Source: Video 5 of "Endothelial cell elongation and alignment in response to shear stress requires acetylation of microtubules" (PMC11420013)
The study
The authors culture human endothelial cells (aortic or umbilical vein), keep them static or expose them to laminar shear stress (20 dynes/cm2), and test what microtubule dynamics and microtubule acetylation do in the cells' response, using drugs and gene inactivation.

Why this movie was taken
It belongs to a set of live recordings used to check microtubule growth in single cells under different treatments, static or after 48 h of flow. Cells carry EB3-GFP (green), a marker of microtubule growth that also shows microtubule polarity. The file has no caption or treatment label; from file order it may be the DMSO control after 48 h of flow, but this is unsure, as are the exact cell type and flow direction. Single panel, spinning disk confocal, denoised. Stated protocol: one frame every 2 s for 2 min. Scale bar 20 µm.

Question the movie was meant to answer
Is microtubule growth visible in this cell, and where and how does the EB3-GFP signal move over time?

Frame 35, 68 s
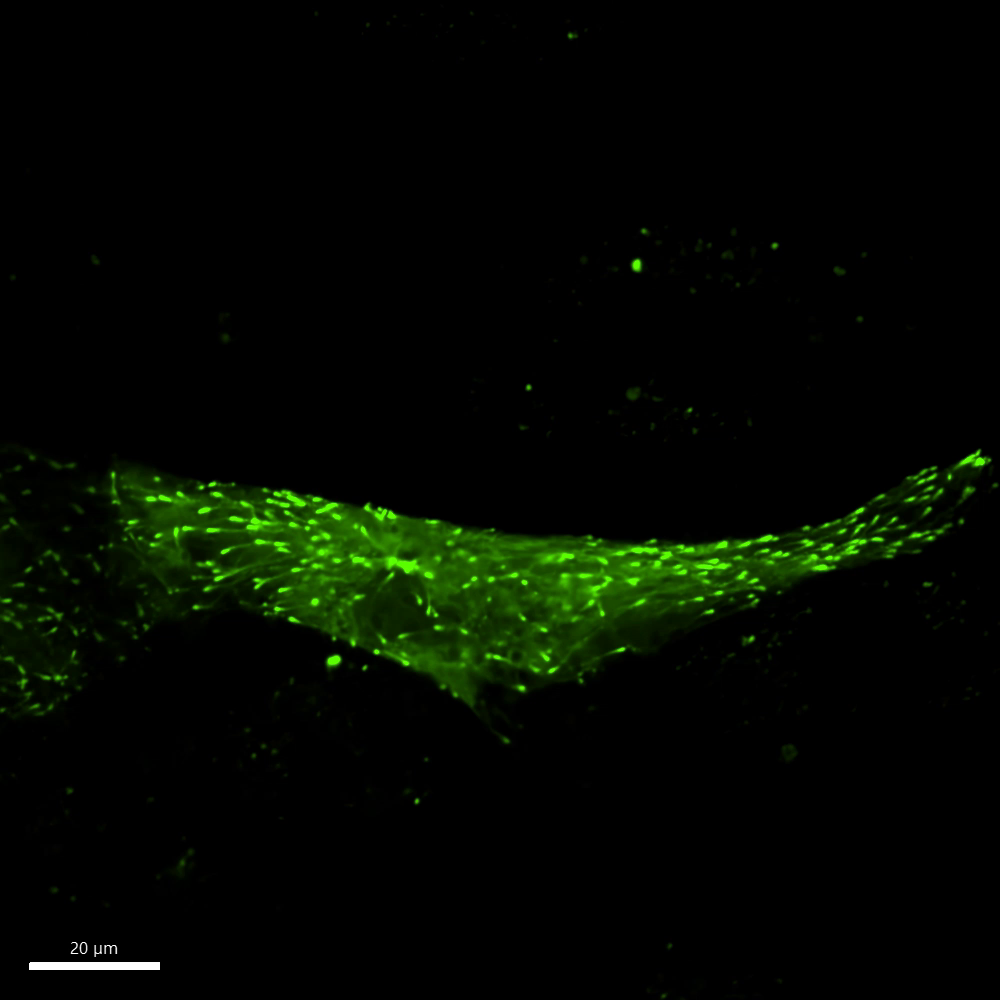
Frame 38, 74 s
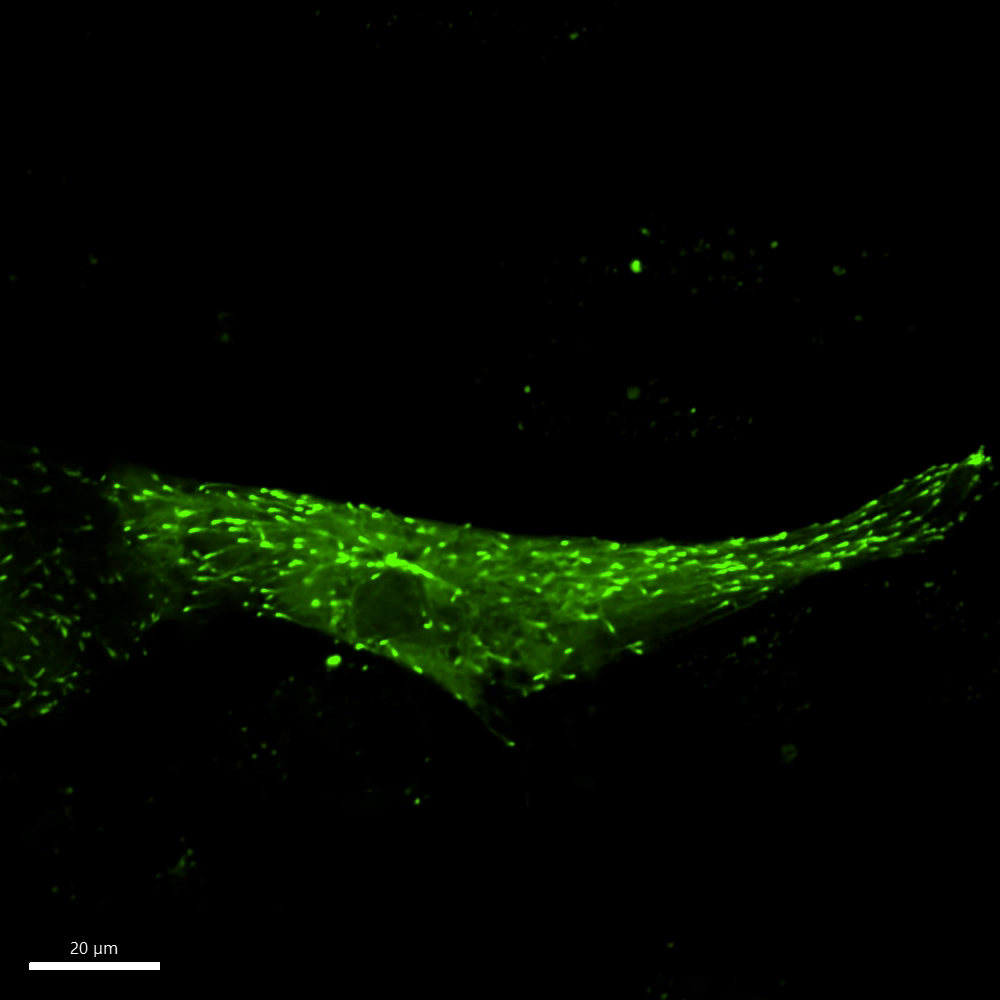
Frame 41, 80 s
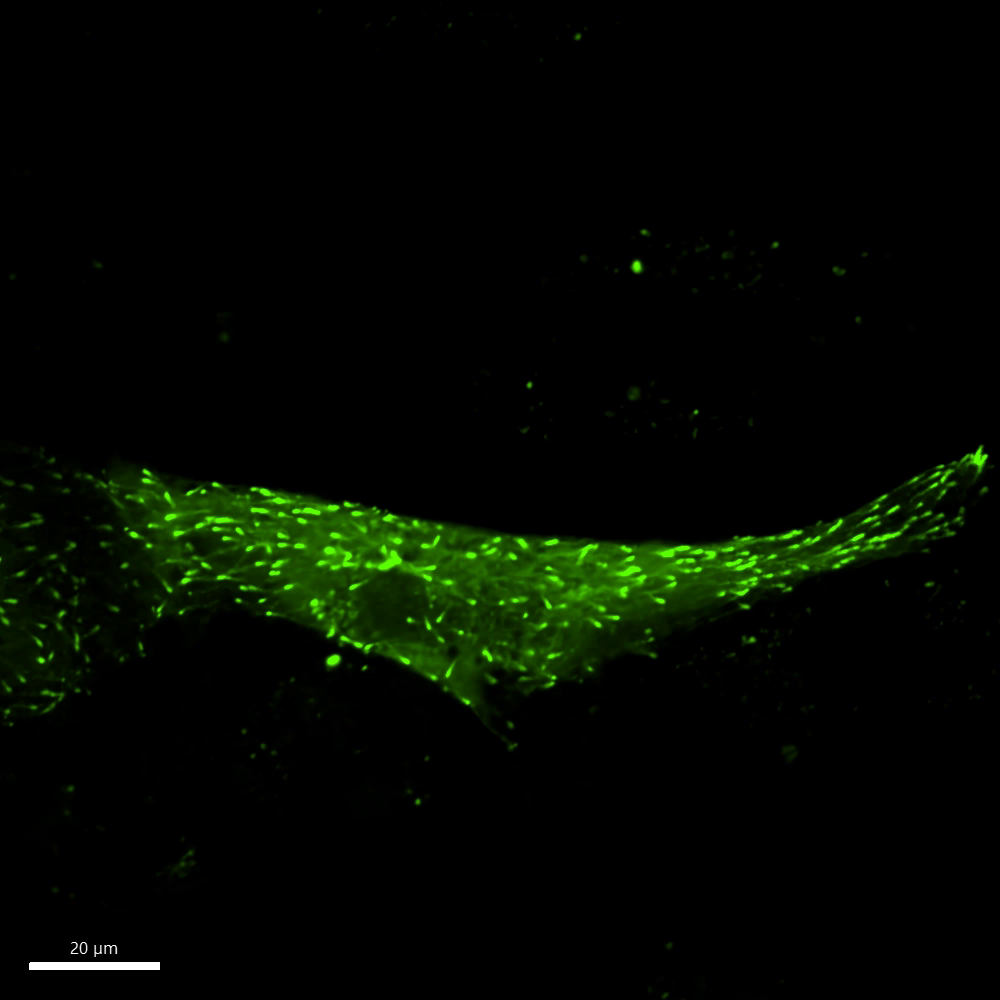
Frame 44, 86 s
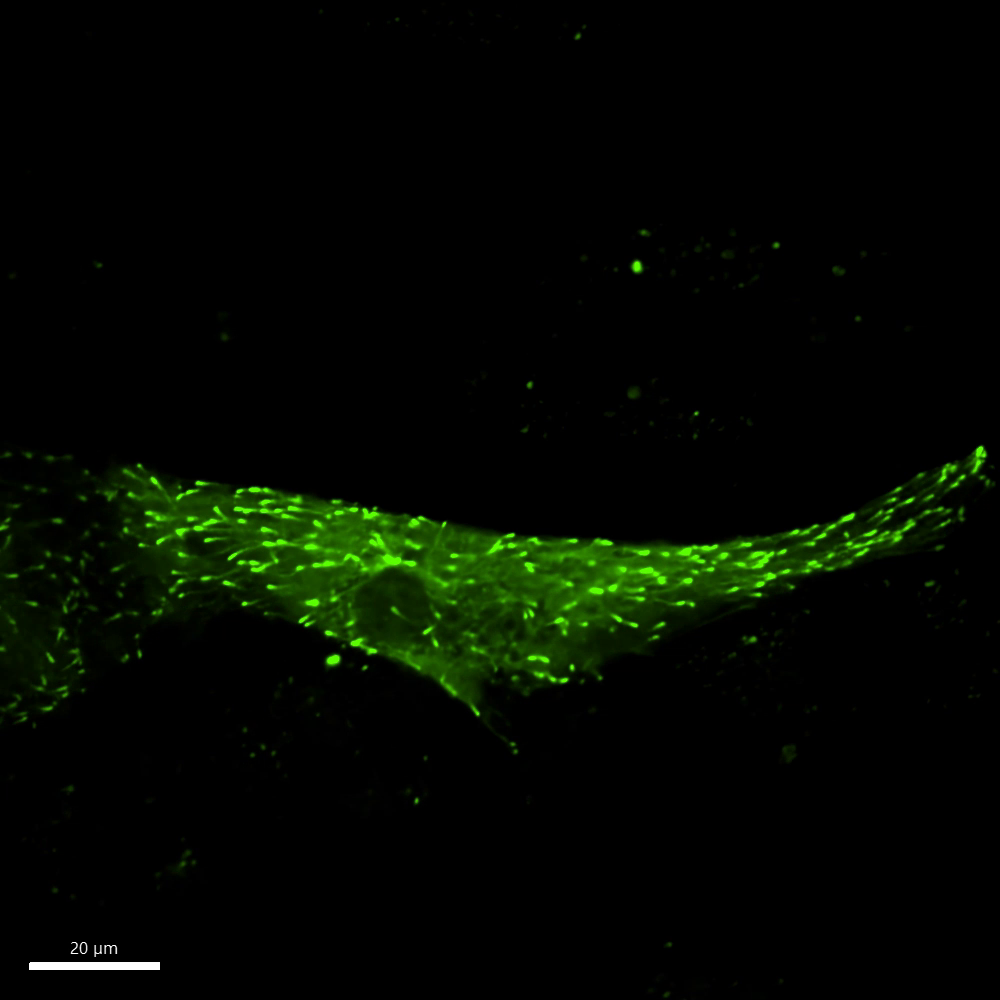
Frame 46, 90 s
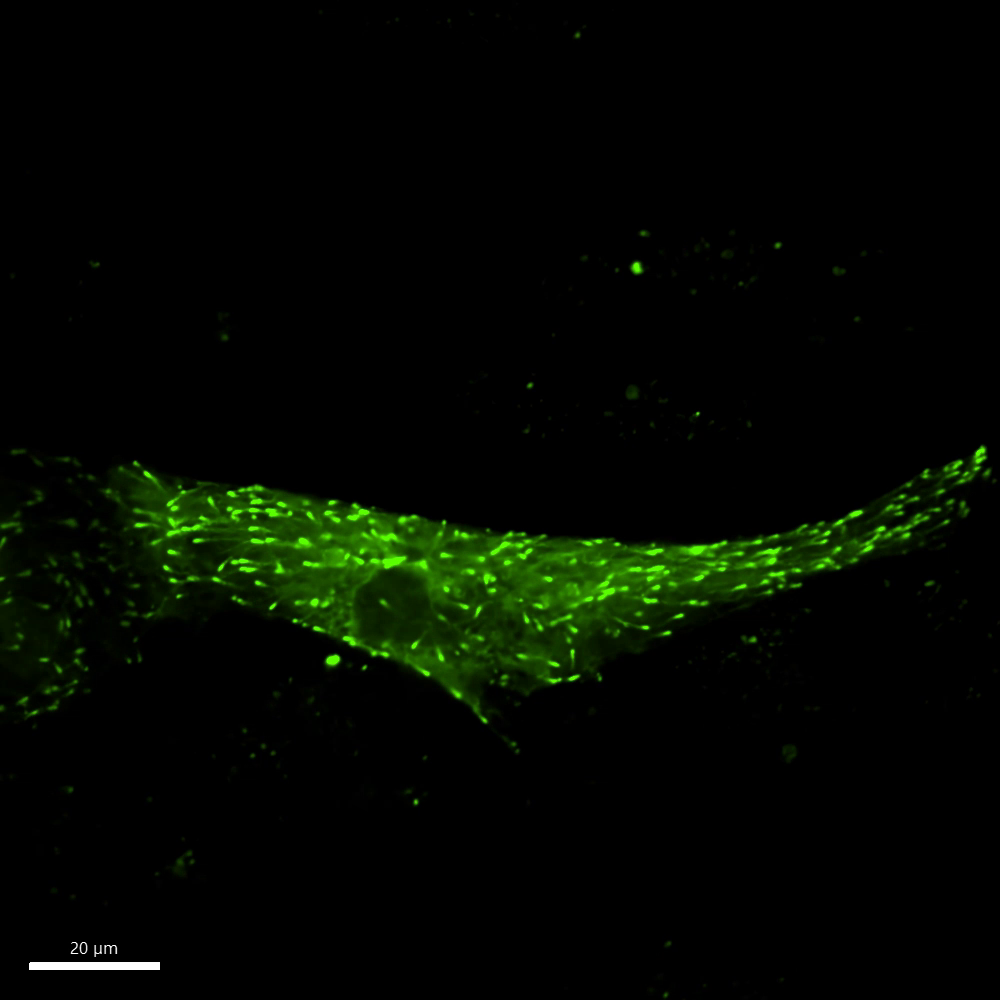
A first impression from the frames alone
Two inward-growing comets cross the nucleus on nearly the same path, about half a minute apart. Seen: one comet enters from the arm side and crosses toward the blunt end (66-98 s). Another follows over the nuclear area (about 98-120 s) with its tail also toward the arm. On the contact sheets their mid-nuclear positions (about 82-90 s and 108-120 s) lie within roughly 1-2 µm. An inward comet at 56-70 s also came in over the nucleus. Inference: a repeated inward route could be one microtubule that shrank and was rescued, a second microtubule guided along the first, or a non-centrosomal site on the arm side sending ends inward. The reversed polarity is already in the notes; the shared path is the new part. It matters because reversed ends would alter cargo direction locally.

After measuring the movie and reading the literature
Backward-growing microtubules cross, not share, a nuclear path
In one blood-vessel cell, two separate microtubule ends grew backwards over the nucleus along paths that lay 1 to 2 micrometres apart and crossed only once, which is no closer than is usual for neighbouring microtubules heading the same way.

The first reader saw two comets grow inward over the nucleus and proposed that they used nearly the same route, perhaps because one microtubule was rescued, or a second was guided along the first.

The comets are real, one pair in one cell. Comet A runs from the arm side to the far upper edge of the nucleus between 48 and 100 s; comet B follows from lower on the arm side and is over the main nuclear area from about 104 to 120 s. Speeds are 0.47 and 0.42 µm/s. A third inward comet, C, passed earlier along the lower nuclear edge.

The reader's distance is right: over the nucleus the paths lie 1 to 2 µm apart. What fails is calling that a shared path. They meet at one point and separate on both sides, up to 1.7 µm over the nucleus and 4 µm at x=470 on the arm side. Nearby pairs with similar headings are often closer: A-B is at the 29th percentile of 967. Among all 91 pairs over this nucleus it is at the 11th, so on the close side but not exceptional. Nuclear drift is at most 0.17 µm.

Rescue is excluded: both ends were growing at once, 13-14 µm apart. A single source is unlikely, but first visible positions are not births, and minus ends were not imaged.

The measure does detect a shared route. A lies on C's path for 6.9 µm before the nucleus, mean separation 0.23 µm, about 16 s later. That could be guidance or a bundle, but overlap is common in this crowded projection: 180 of 9,366 pairs exceed 4 µm. I ran no chance model, and A's link at frames 32-39 is partly by hand, with one jump at twice its usual speed. I leave this open.

Six tracks pass close to the meeting point, beside a narrowing of the dark nuclear area. A groove funnelling ends is conceivable, but the spot was chosen afterwards and similar or higher counts occur elsewhere in the arm half. It is a weak lead.

Other movies also contain inward comets, 4 of 4 opened, but the paired crossing was not tested in them.

The source paper uses these movies as drug checks; its EB3 stills and captions and the passages read do not mention this. The nearest paper opened shows comets guided along existing microtubules in fly neurons (PMC7394546); non-centrosomal microtubules in human endothelial cells are known (PMC5898915). What remains is one ordinary crossing, so the score is low.

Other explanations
1. One microtubule rescued: against, coexistence of A-B in frames 41-51 and of A-C from frame 25. Less than 2%.
2. B guided along A's lattice: against, one crossing, 24° difference in heading, ordinary separation; for, 11th percentile among nuclear pairs. About 5%. Brief contact guidance near the crossing is not excluded.
3. A guided along C's microtubule, or both on one bundle, before the nucleus: for, 6.9 µm at mean 0.23 µm. Against, such overlap is common (180 of 9,366 pairs over 4 µm, 44 over 6.5 µm; a check, linker errors possible), no chance model was run, and A's link there is partly by hand. About even.
4. One arm-side source for A and B: first visible positions are 7.5 µm apart and C was already at (542,627); but first visible is not birth, and B's origin is hidden among other comets. About 10%. Non-centrosomal origin in general: plausible, untested.
5. Identity error in A at frames 32-39: about 15%. It would weaken the A-C overlap and A's origin, not the A-B offset over the nucleus.
6. Drift: at most 0.17 µm; excluded as the cause.

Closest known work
PMC7394546 (opened by passages), the nearest: in Drosophila neuron cell bodies EB1 comets turn and appear guided along existing microtubules, dependent on Kinesin-2, with Golgi origins. Same: a growing end following an existing route, as A may follow C. Differs: neurons, genetic tests, many cells.
PMC5898915 (opened by passages): human umbilical vein endothelial cells have a significant non-centrosomal microtubule population, with CAMSAP2 and Golgi involved. Same: endothelial cells and EB3-GFP. Differs: the passages read do not measure inward paths over the nucleus.
PMC12174318 (title and abstract opening only): microtubule-associated nuclear envelope invaginations; a different context.
What is left as new: only the example, one crossing in one endothelial cell. No new principle.

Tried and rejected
- 'Nearly the same path': 1 pair measured, rejected by two nulls, though one of them leans close.
- Rescue of one microtubule: rejected by coexistence.
- Drift as the cause of the offset: rejected. Whole-nucleus thresholding was unstable and not used.
- Movie-wide inward count as a comparison: rejected, because far inward tracks in this movie are mostly the neighbouring cell's.
- Funnel at the nuclear border: kept only as a weak lead, because equal or higher track counts exist elsewhere.
- Not run: a chance model for the A-C overlap; the paired-crossing test in the other movies.
- Failed scripts: checks, redone in checks.

